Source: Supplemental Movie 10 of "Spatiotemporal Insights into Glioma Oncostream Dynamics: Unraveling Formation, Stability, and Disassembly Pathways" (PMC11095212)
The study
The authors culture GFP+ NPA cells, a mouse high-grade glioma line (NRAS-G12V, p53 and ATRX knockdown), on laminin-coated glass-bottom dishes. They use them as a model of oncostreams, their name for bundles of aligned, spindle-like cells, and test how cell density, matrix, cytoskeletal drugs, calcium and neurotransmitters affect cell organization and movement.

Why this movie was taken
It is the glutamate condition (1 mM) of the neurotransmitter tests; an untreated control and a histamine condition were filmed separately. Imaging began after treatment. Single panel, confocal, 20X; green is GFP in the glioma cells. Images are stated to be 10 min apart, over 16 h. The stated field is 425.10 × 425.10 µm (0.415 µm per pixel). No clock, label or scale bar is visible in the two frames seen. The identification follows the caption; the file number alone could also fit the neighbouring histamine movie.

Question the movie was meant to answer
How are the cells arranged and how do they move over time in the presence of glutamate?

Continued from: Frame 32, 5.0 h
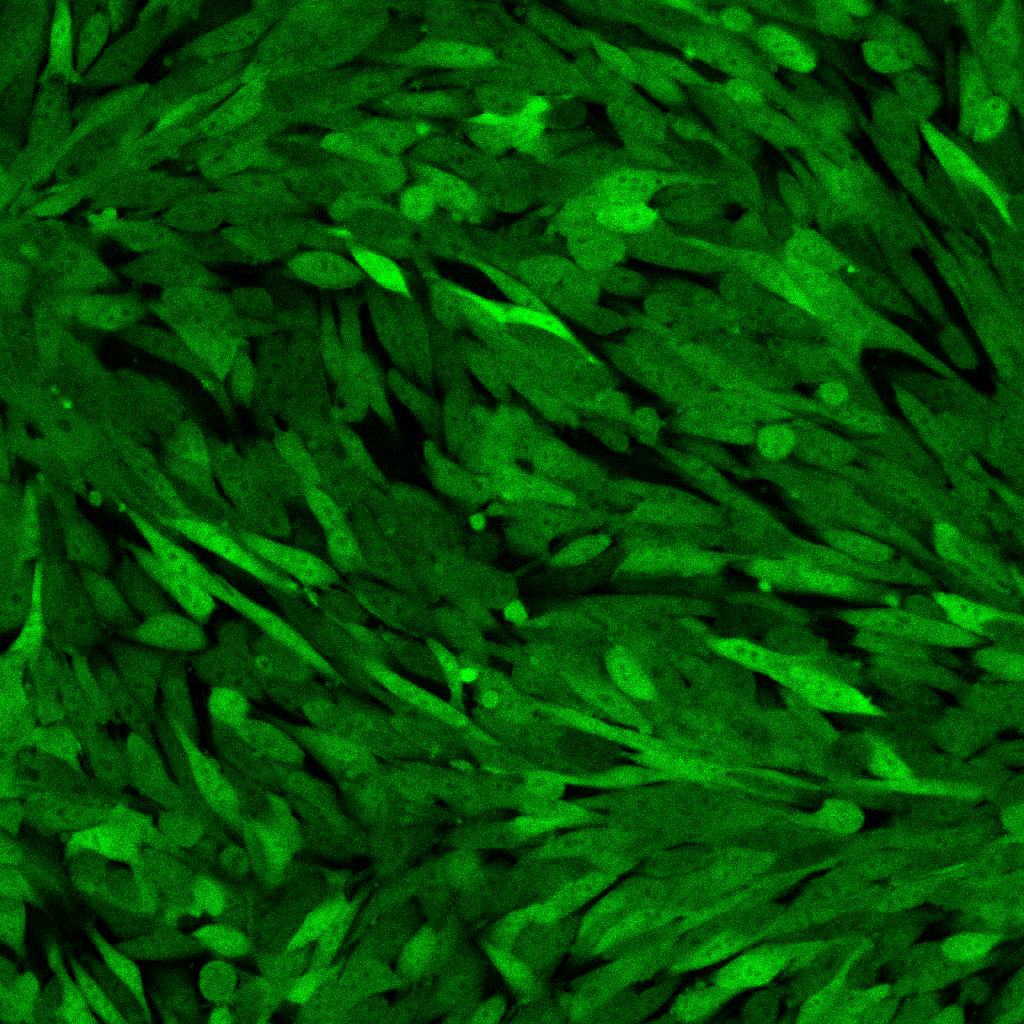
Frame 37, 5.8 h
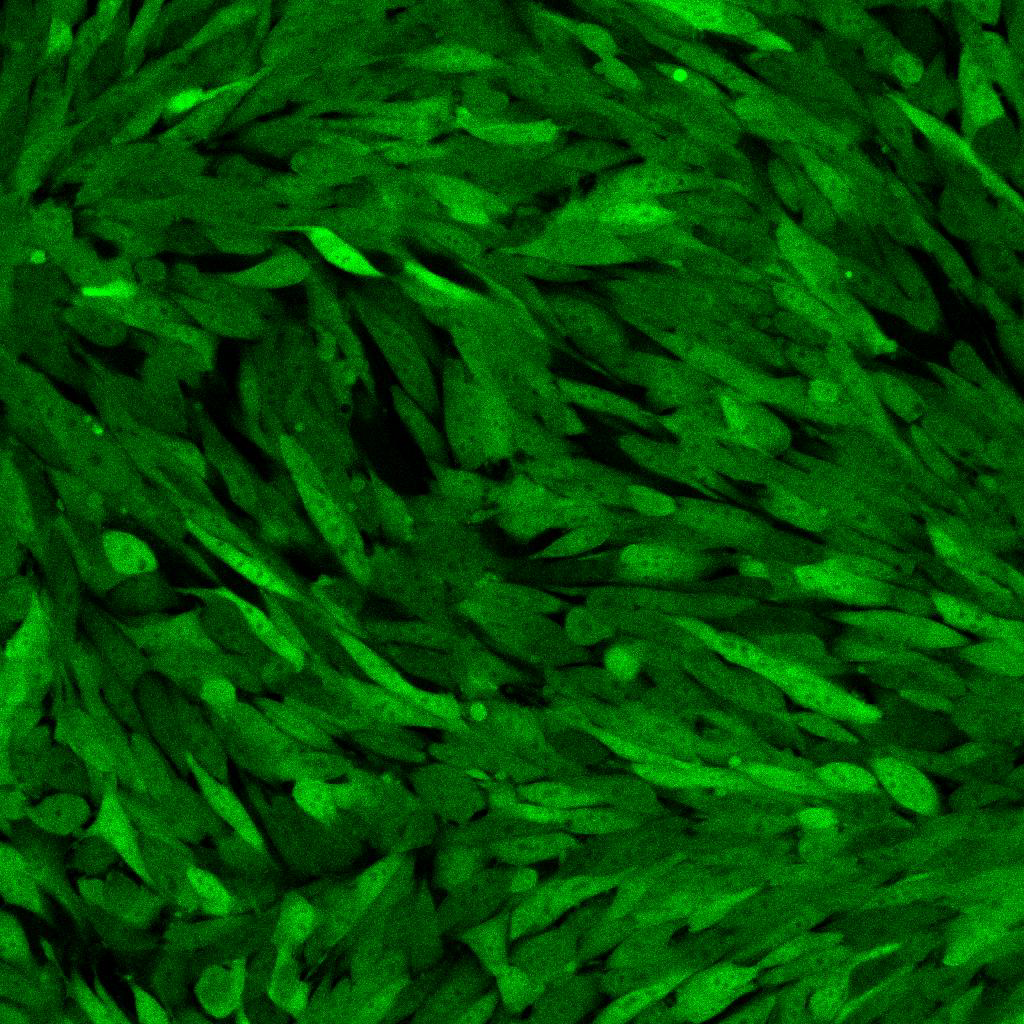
Overlapping glioma cells slide apart along the oblique axis, so the file left of centre again changes members while its orientation lasts. Its broad rear body resolves into two: an oval cell stays nearly in place, while a narrow spindle glides about 25 µm toward the lower right in the last 20 minutes. Overlap fits better than division, since no mitotic sphere preceded it. At the front of the file, a crosswise neighbour that stood apart at 5.0 h presses against the spindle's tip, making it look forked, until their outlines blend into one blunt end. Meanwhile, two bright spindles above the centre travel the other way, toward the upper left.

Near the lower left edge, the brighter of the two probable daughters elongates and shows nucleoli again by 5.7 h, as expected when a nucleus re-forms after mitosis. A bright neighbour wraps partly around the smooth sphere below it. In the lower right bundle, a broad body gives way to two end-to-end ovals within 10 minutes; nucleoli stay visible in the front cell throughout, which favours overlapped cells separating over division. Some bright fragments below the centre disappear, so death there remains plausible but unproven.

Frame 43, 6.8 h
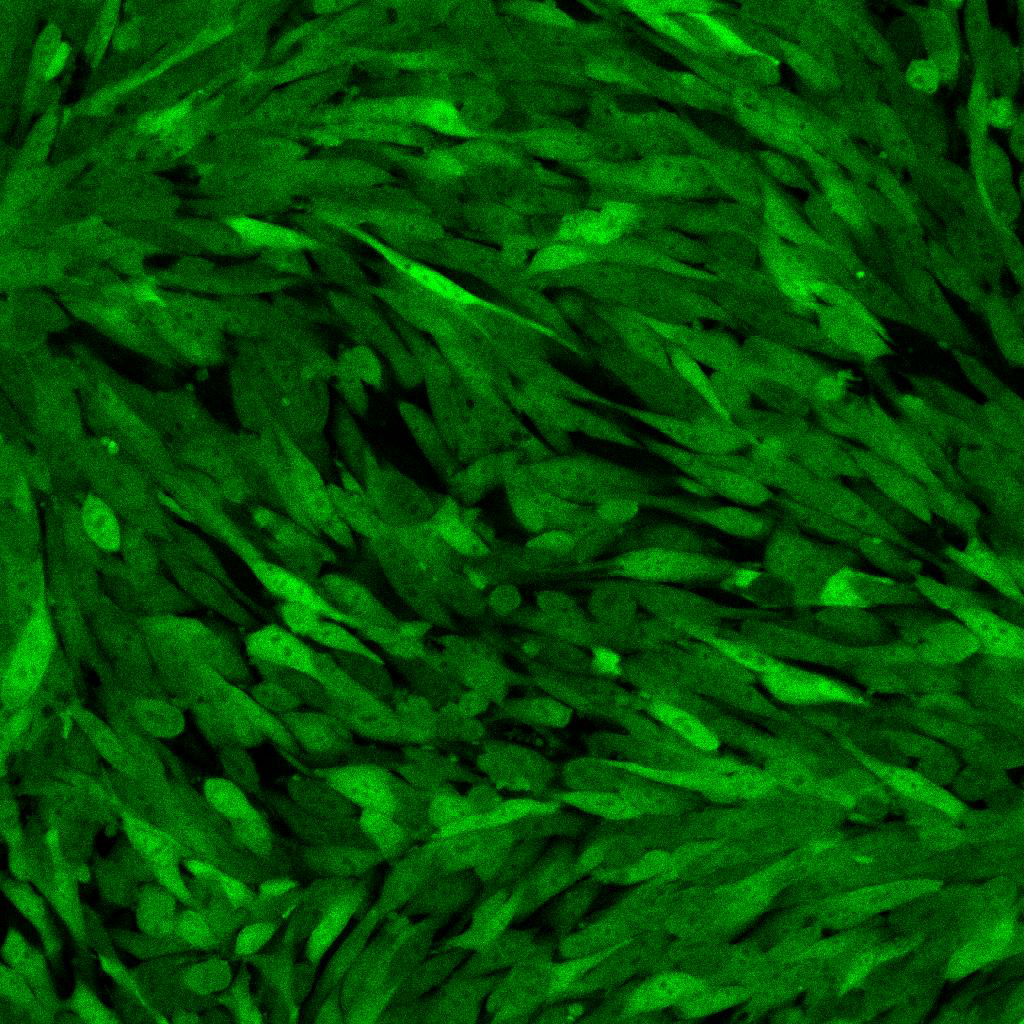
Opposing movements now compress the oblique file that earlier stretched and slid apart. The rear spindle pushes its body toward the lower right while the front spindle's body appears to shift toward the upper left, about 25–30 µm in 10 minutes near 6.3 h, probably by contracting along its tapered process. By 6.6 h they overlap, with a sphere wedged beside them, and by 6.8 h they form a compact cluster whose outlines blend, making identities less certain. Shared alignment can thus guide cells into collisions.

Below the file, a narrow spindle withdraws its ends and thickens nearly in place. A nearby rounded cell retains nucleolus-like dark spots at 6.8 h, which argues against mitosis. In contrast, of the two bright spindles above the centre, the leading one advances about 30 µm while the other roughly doubles its visible length.

The small body near the fragments below the centre vanishes after 6.5 h, leaving specks in a dark pocket; death and detachment remain plausible.

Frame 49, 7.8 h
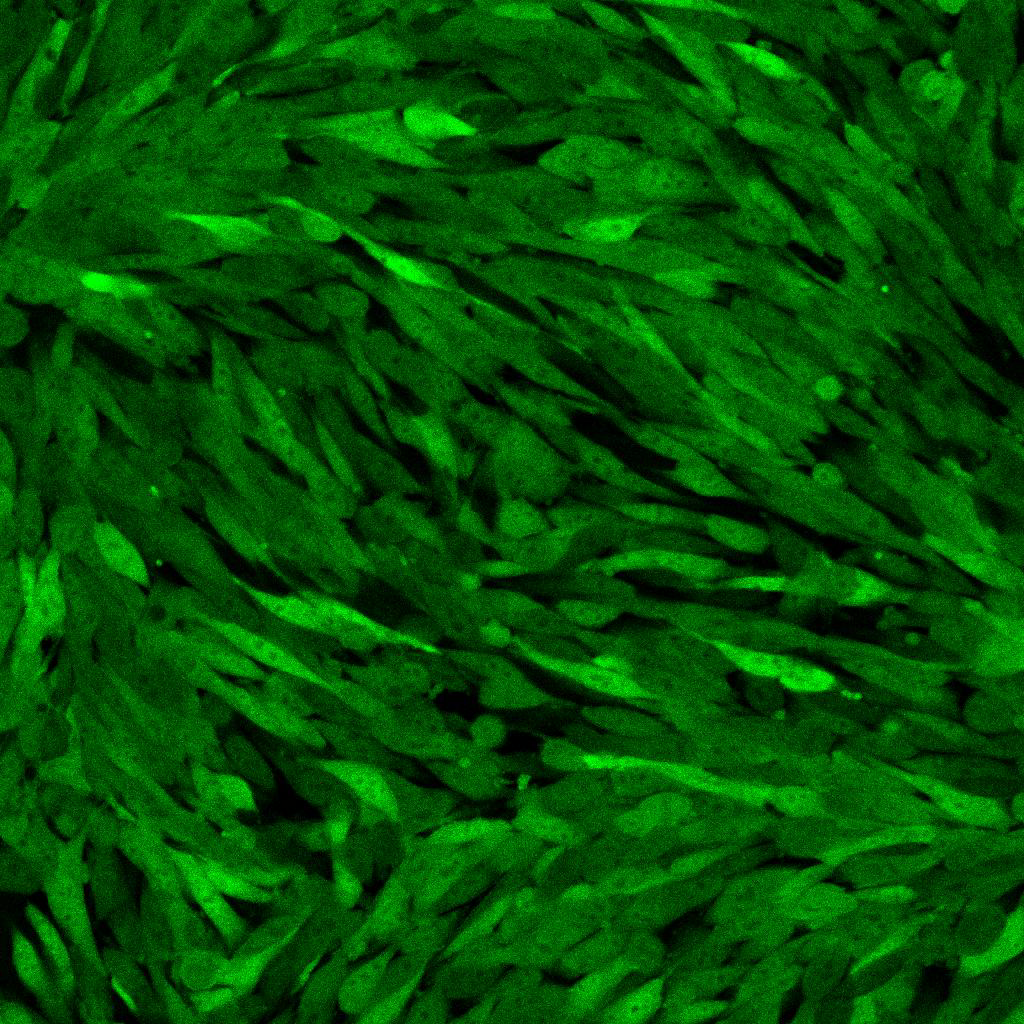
The compact cluster left of centre gives way to tapered, parallel spindles, so collisions here do not stop the glioma cells from realigning. Its bright members merge into one broad outline by 7.3 h, which by 7.8 h tapers at both ends; the second cell is probably still overlapped or has thinned out of view. Just below, a blunt cell stretches along the same axis with little net travel. Confinement by neighbours plus traction at both ends could explain this.

Right of the file, an oval cell appears to glide about 35–40 µm toward the upper left while elongating, again opposing earlier rightward movers. In the lower right bundle, the bright pair withdraws its tapered tail, leaving specks where the tip was, probably shed membrane.

Beside the persistent fragments, another oval cell contracts into a smooth sphere about 15 µm across after 7.4 h, opening a dark pocket. Its nucleoli, visible at 7.1 h, can no longer be seen, so mitotic rounding is possible, as are contraction, detachment or early death; no daughters have appeared yet. Meanwhile, the large central gap largely fills as a slit to its right lengthens, so space is redistributed.

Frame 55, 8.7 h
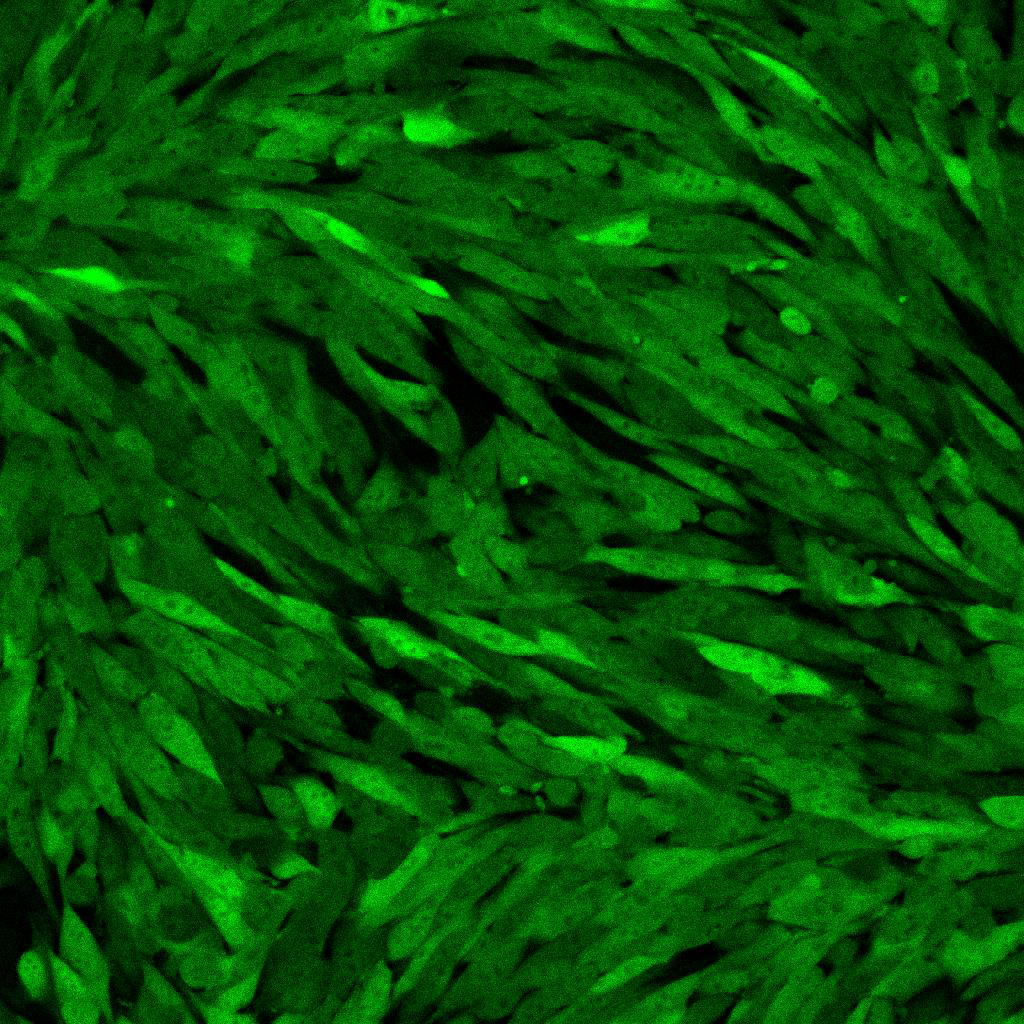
Overlapping glioma cells separate again along the oblique axis. Left of centre, the broad spindle resolves by 8.2 h into two end-to-end cells, confirming that its missing partner had been hidden; the front cell then moves toward the lower right, opening a short gap. Beside it, another bright body stretches about 30 µm toward the upper left, so polarity still differs between neighbours.

The sphere near the fragments probably divides. At 7.9 h it gives way to two adjoining bodies, the larger crossed by a dark band where condensed chromosomes may exclude GFP; they stand apart at 8.1–8.2 h and flatten by 8.7 h. Rounding about 20–30 minutes earlier, with loss of visible nucleoli, fits mitosis, though no chromosome label confirms it. Just to its right, a frayed bright cell end compacts into a sphere by 8.6 h, then re-elongates within 10 minutes, faster than the earlier recoveries.

Near the centre, cells draw apart and a large gap reopens after 8.2 h, bordered by curved, tapered cells, probably through retraction. The outer domains keep their axes.

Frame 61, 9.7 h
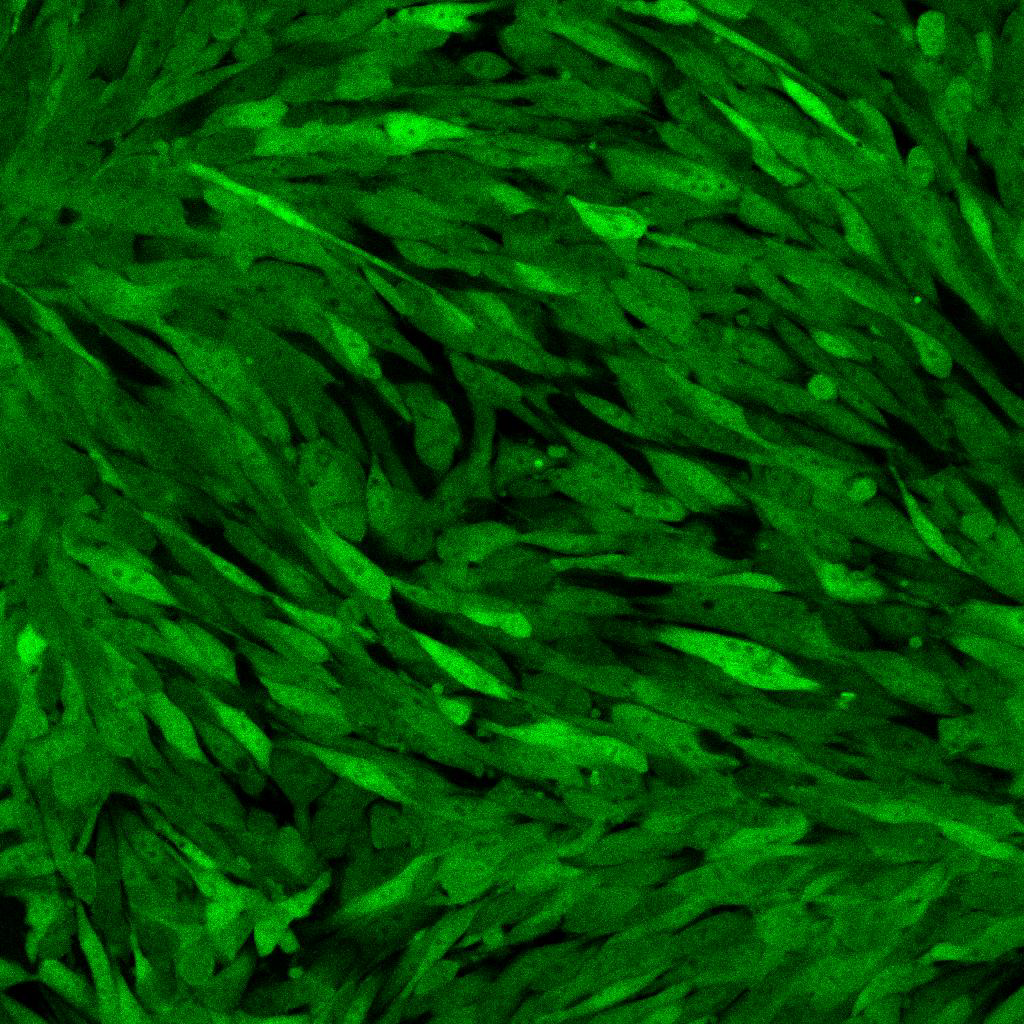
Neighbouring glioma cells now stream past one another along the oblique axis. A bright spindle below the centre glides roughly 55 µm toward the upper left and a trailing cell follows by about 25 µm, while the file's bright body slides about 30 µm the other way between them. The leader briefly rounds beside a dim compact cell near 9.4 h, then re-elongates within 10 minutes at a steeper angle. Its nucleus remains outlined, so contraction while squeezing past an obstacle fits better than mitosis.

At the upper left, another spindle draws out into a needle at least 80 µm long as its thick body advances about 35 µm, probably pulling forward while its rear stays anchored. At the lower left domain edge, a triangular cell becomes jagged as space opens, suggesting uneven retraction from persistent adhesions. Conversely, an oval cell and a thin curved process occupy much of the central gap.

The probable daughters near the fragments have flattened among their neighbours, so they cannot be followed further.

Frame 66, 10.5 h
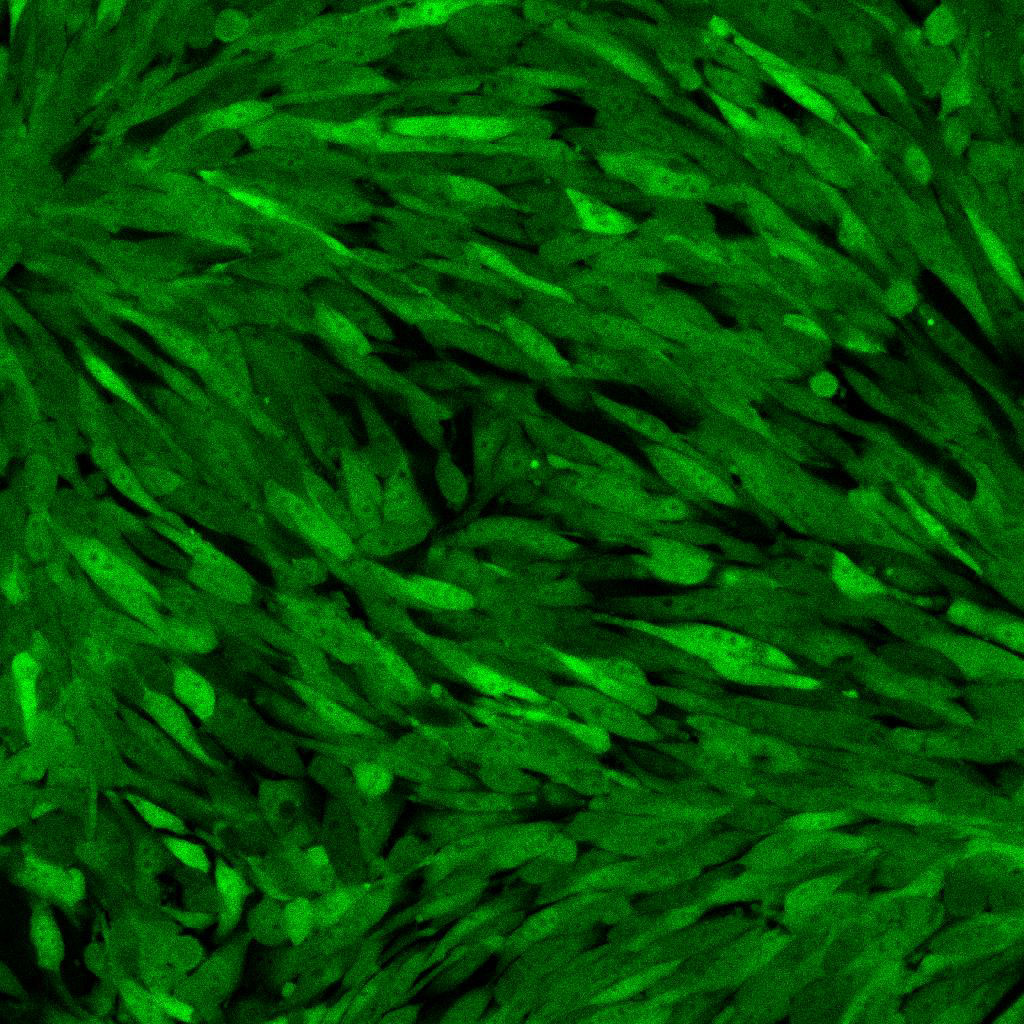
Opposing traffic along the oblique axis persists, but the cells move by different modes. The bright leader below the centre pulls in its rear mostly within the first 10–20 minutes, broadens around a notched front, then advances more slowly. Its follower glides steadily about 25 µm the same way, while the bright spindle beside them creeps about 15 µm toward the lower right. Rear release and front extension probably need not be tightly coupled in these cells. At the upper left, the needle shortens with its forward tip nearly fixed, as expected if its anchored rear finally lets go, though part could leave the focal plane.

Cells also enter division. In the central gap, the dim oval cell rounds up by 9.9 h and is replaced at 10.0 h by two adjoining bodies, one with a dark curved figure, so it probably divides. Left of the file, a tapered spindle contracts in place into a sphere over about 40 minutes; a dark streak crosses it at 10.5 h, possibly aligned chromosomes, but it has not split.

The jagged cells at the lower left edge become compact, probably as their last adhesions release. Below the leader, a small compact cell disappears, leaving a speck in a dark pocket; death or detachment is plausible.

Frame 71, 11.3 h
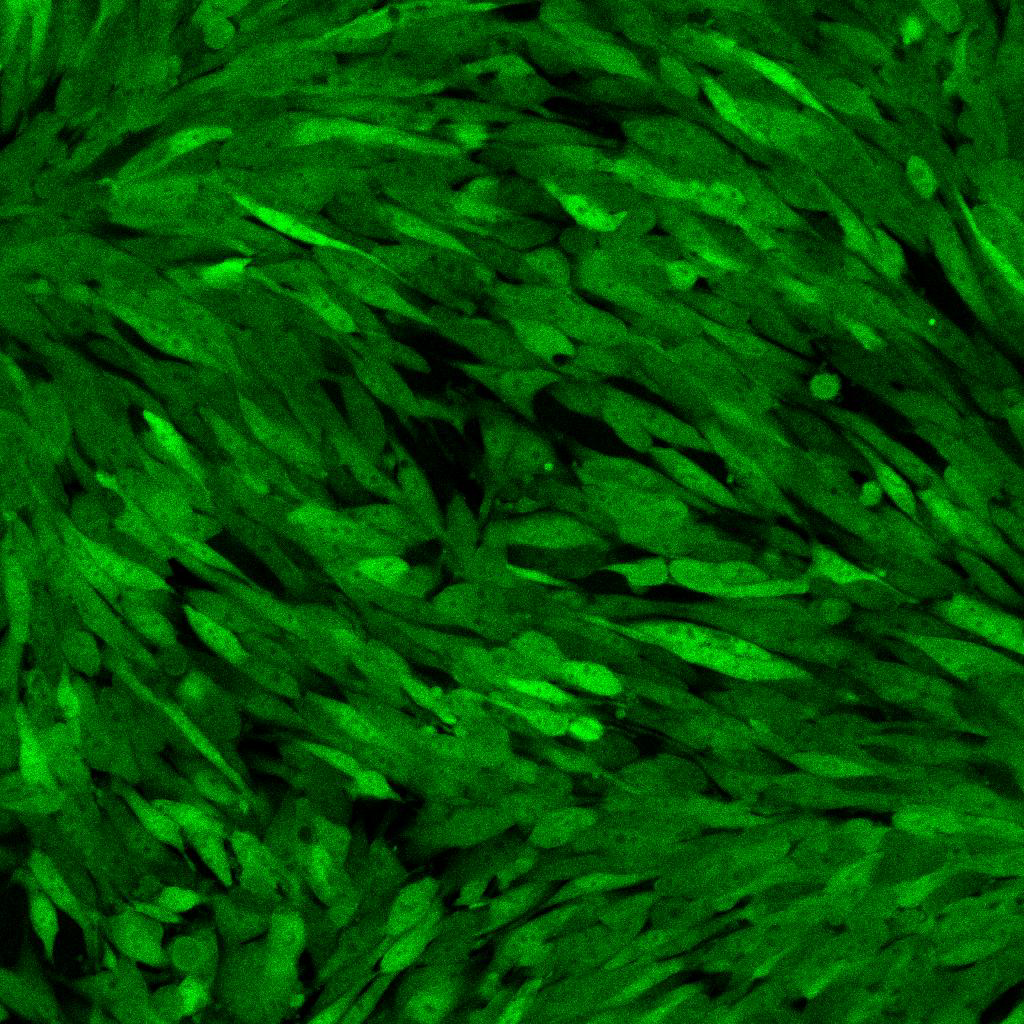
Two glioma cells probably divide while the sheet's oblique axis holds. Near the lower end of the left file, the sphere crossed by a dark streak at 10.5 h becomes two bodies by 10.8 h. They stay joined end to end, and by 11.3 h both taper along the local axis, the upper one drawn out to about 40 µm. Right of centre, a rounded oval without visible nucleoli likewise gives way at 10.8 h to two compact bodies, each with a dark centre, as expected if condensed chromosomes exclude GFP. They remain in contact, and the right-hand one soon blends with an elongated cell beneath it. Daughters therefore appear to re-spread along the axis their neighbours already share.

In the upper arch, a long bright spindle shortens into a ball within about 20 minutes and then dims, through flattening or leaving the focal plane; no daughters are visible there.

Left of centre, an oval cell retreats about 20 µm toward the upper left, while the former needle slides about 15 µm the other way. The central gap widens as neighbouring cells withdraw.

